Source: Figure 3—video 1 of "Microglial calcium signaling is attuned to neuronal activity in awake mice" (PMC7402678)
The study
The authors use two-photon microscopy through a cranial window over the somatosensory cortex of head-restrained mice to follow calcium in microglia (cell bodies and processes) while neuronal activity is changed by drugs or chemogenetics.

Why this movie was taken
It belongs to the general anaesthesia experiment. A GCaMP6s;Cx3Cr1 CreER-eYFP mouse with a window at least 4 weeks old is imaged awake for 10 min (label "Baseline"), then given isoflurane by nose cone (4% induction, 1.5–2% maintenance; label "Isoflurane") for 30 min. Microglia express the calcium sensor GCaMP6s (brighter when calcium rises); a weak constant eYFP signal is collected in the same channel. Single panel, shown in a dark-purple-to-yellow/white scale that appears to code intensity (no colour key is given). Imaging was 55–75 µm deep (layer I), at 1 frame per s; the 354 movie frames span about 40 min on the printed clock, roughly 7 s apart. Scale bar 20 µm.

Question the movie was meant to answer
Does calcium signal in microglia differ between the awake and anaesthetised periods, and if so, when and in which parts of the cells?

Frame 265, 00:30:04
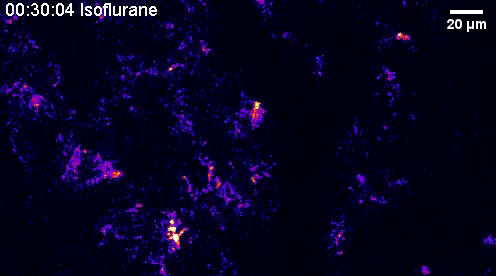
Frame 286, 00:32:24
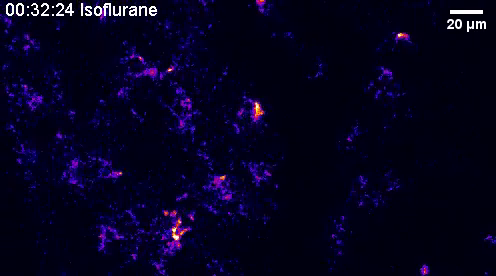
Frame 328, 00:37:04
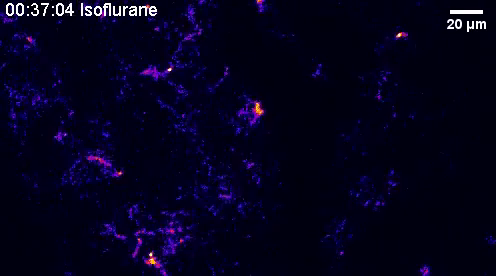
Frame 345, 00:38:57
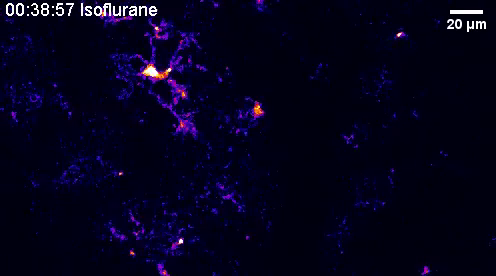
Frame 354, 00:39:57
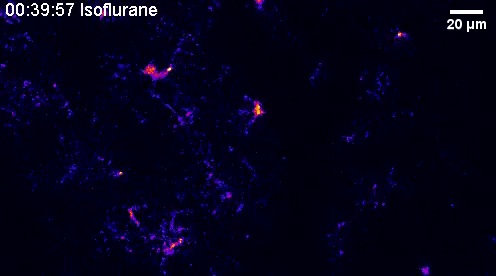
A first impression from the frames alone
Branches of one microglial cell light up separately for minutes before the whole cell fires. Seen: the branches that are lit together at 38:57 had earlier been lit one or a few at a time. The distal end of the lower branch and a spot above the soma are bright at 30:57, an upper-right branch at 32:04, the lower branch and its end at 33:11, a mid-length segment at 34:17, and a lower-left branch at 37:37. The field is dim at 38:44, then soma and arbor saturate together by 38:57 and are back near rest by about 39:24. Inference: each branch may be a semi-independent calcium compartment, and a global event may occur when several cross threshold together or stores have refilled during a lull. The notes treat the whole-cell event and the branch flares separately; the minutes-long history within one cell may be the more informative feature. One event only, and the cell was drifting into focus, which also makes branches easier to see.

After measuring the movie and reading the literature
Microglial branches flicker alone, then whole cell fires
In one mouse microglial cell under isoflurane, branches brightened mostly one or a few at a time for minutes without a clear cell-body signal, went quiet for about a minute, and then the whole cell lit up once; the branch activity did not build up towards that event.

This rests on one cell and one whole-cell event; no mechanism was tested. Late in isoflurane, a microglial cell at upper left lights up completely at frames 345-347 and is nearly back to rest by 349. The first reader saw its branches light up piecemeal for about eight minutes before. That is right in substance. Bright pixels before the event are 3.6 times denser on this arbor than in the box as a whole, beyond every shifted-mask control, and 11 of 14 branch flares lie mainly on it. Three do not, including the lower-left flare at 37:37 that the reader listed. Branch traces are uncorrelated (median r near zero) and overlap as often as independent branches would, though four were active together at 275-277. The soma shows no clear event; a weak rise at 288-297 coincides with a branch flare and with the cell coming into focus.

The proposed link between flares and event is not supported. Branch activity peaked at 265-300, fell, and was absent or very weak for the ten frames before the event, at every detection threshold tried. Its total was ordinary for this cell under isoflurane, and four active regions at 275-276 did not ignite the soma. Store refilling is untested. The focal plane changed before about frame 267, which weakens comparison with earlier periods.

One further detail: at frame 344, seven of nine branch regions had reached 25-48% of their own peak, the soma 15%, and the stem, left branch and up-shaft 6% or less. The event may have begun in the arbor, or thin processes may simply fill faster. How many regions count as active then depends on threshold (six at 3-4 SD, one at 8 SD). In post-kainate cells the order was mixed: of eight, half-maximum came process-first in one and soma-first in four, but onset came process-first in four and soma-first in one, so this neither repeats nor refutes it. The full sequence repeats in 0 of 3 other movies.

The paper plots both ingredients: process-only transients and a joint soma-process peak under isoflurane (Fig 3E), and branches firing without soma (Fig 2-S1). Its text ties whole-cell transients to the post-kainate period. I found no analysis of their history or order. Compartmentalised microglial branch calcium is published (PMC12772526), and a branch-fraction threshold for surges is known in astrocytes (PMC11649242). The observation is sound but mostly ordinary.

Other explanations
1. Branch flares prime the cell, or enough active branches trigger it: about 10%. For: several regions are already up at 344 (6 of 9 at 3-4 SD, 4 at 5 SD, but only 2 at 6 SD and 1 at 8 SD). Against: four active at 275-276 without a soma event; activity declines, then stops.

2. Store refilling in the lull: about 5%, untested. Against: silent ten-frame windows are not rare (8.8% of windows) and no other was followed by a soma event.

3. Focus drift or display artefact for the sequence: about 5%. The drift is real and explains the soma becoming visible at 270-290, and perhaps its rise at 288-297. From 270 registration is stable within 0.2 px and the event is confined to this cell.

4. Flares mostly on neighbours: about 5%. 11 of 14 flares and 74% of flare pixels lie on the arbor; 3 of 14 do not.

5. For the early branch rise only: uniform activation with faster filling of thin processes. Not excluded, and about as likely as arbor initiation. Clipping does not explain it (0.14 without clipped pixels).

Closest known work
Nearest opened: PMC12772526 (Glia 2026, read in part). Same: microglial calcium in vivo is mostly confined to processes, and some events travel toward or away from the soma, limited by branch points. Differs: awake mice; events entering the soma were excluded from its direction analysis. Left as new: only the order within one whole-cell event (branches before soma).

PMC11649242 (eLife 2024, passages read): astrocytes; local activity reaches the soma above about 23% of the arbor, then a surge needing IP3R2. Same idea as the first reader's inference, in another cell type.

PMC7402678 (source, opened): same movie and both ingredients plotted.

PMC11089000 and PMC10791787: search listings only, not opened (centripetal astrocyte integration; process events more frequent than soma events in slice microglia).

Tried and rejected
Build-up before the event: came out against, at thresholds 3-8 SD. Branch-number threshold: against (275-276, four active, no soma). Neighbour overlap: rejected for the set, not for 284-286, 326-329, 331-335. Drift as the cause of the flash: rejected.

Branch-first order in post-kainate cells: a first crude measure put the soma at or before the process median in 14 of 14 components, but bright somata crossed half-maximum on resting fluctuations. A compact-soma measure gave, before the script stopped with an error after 8 cells, half-maximum process-first in 1, tied in 3, soma-first in 4; 4 SD onset process-first in 4, tied in 3, soma-first in 1. Onset favours the brighter-signal processes, and half-maximum could not have seen the main-movie lead either, because there all regions are below half at 344. So this is inconclusive, and the 14 of 14 is withdrawn as evidence.

Other large events in main (237, 271, 320) and Fig 6 (269, 504): arbor patches without a clear soma. Neighbour-soma search: threshold missed visible flashes, so not counted.

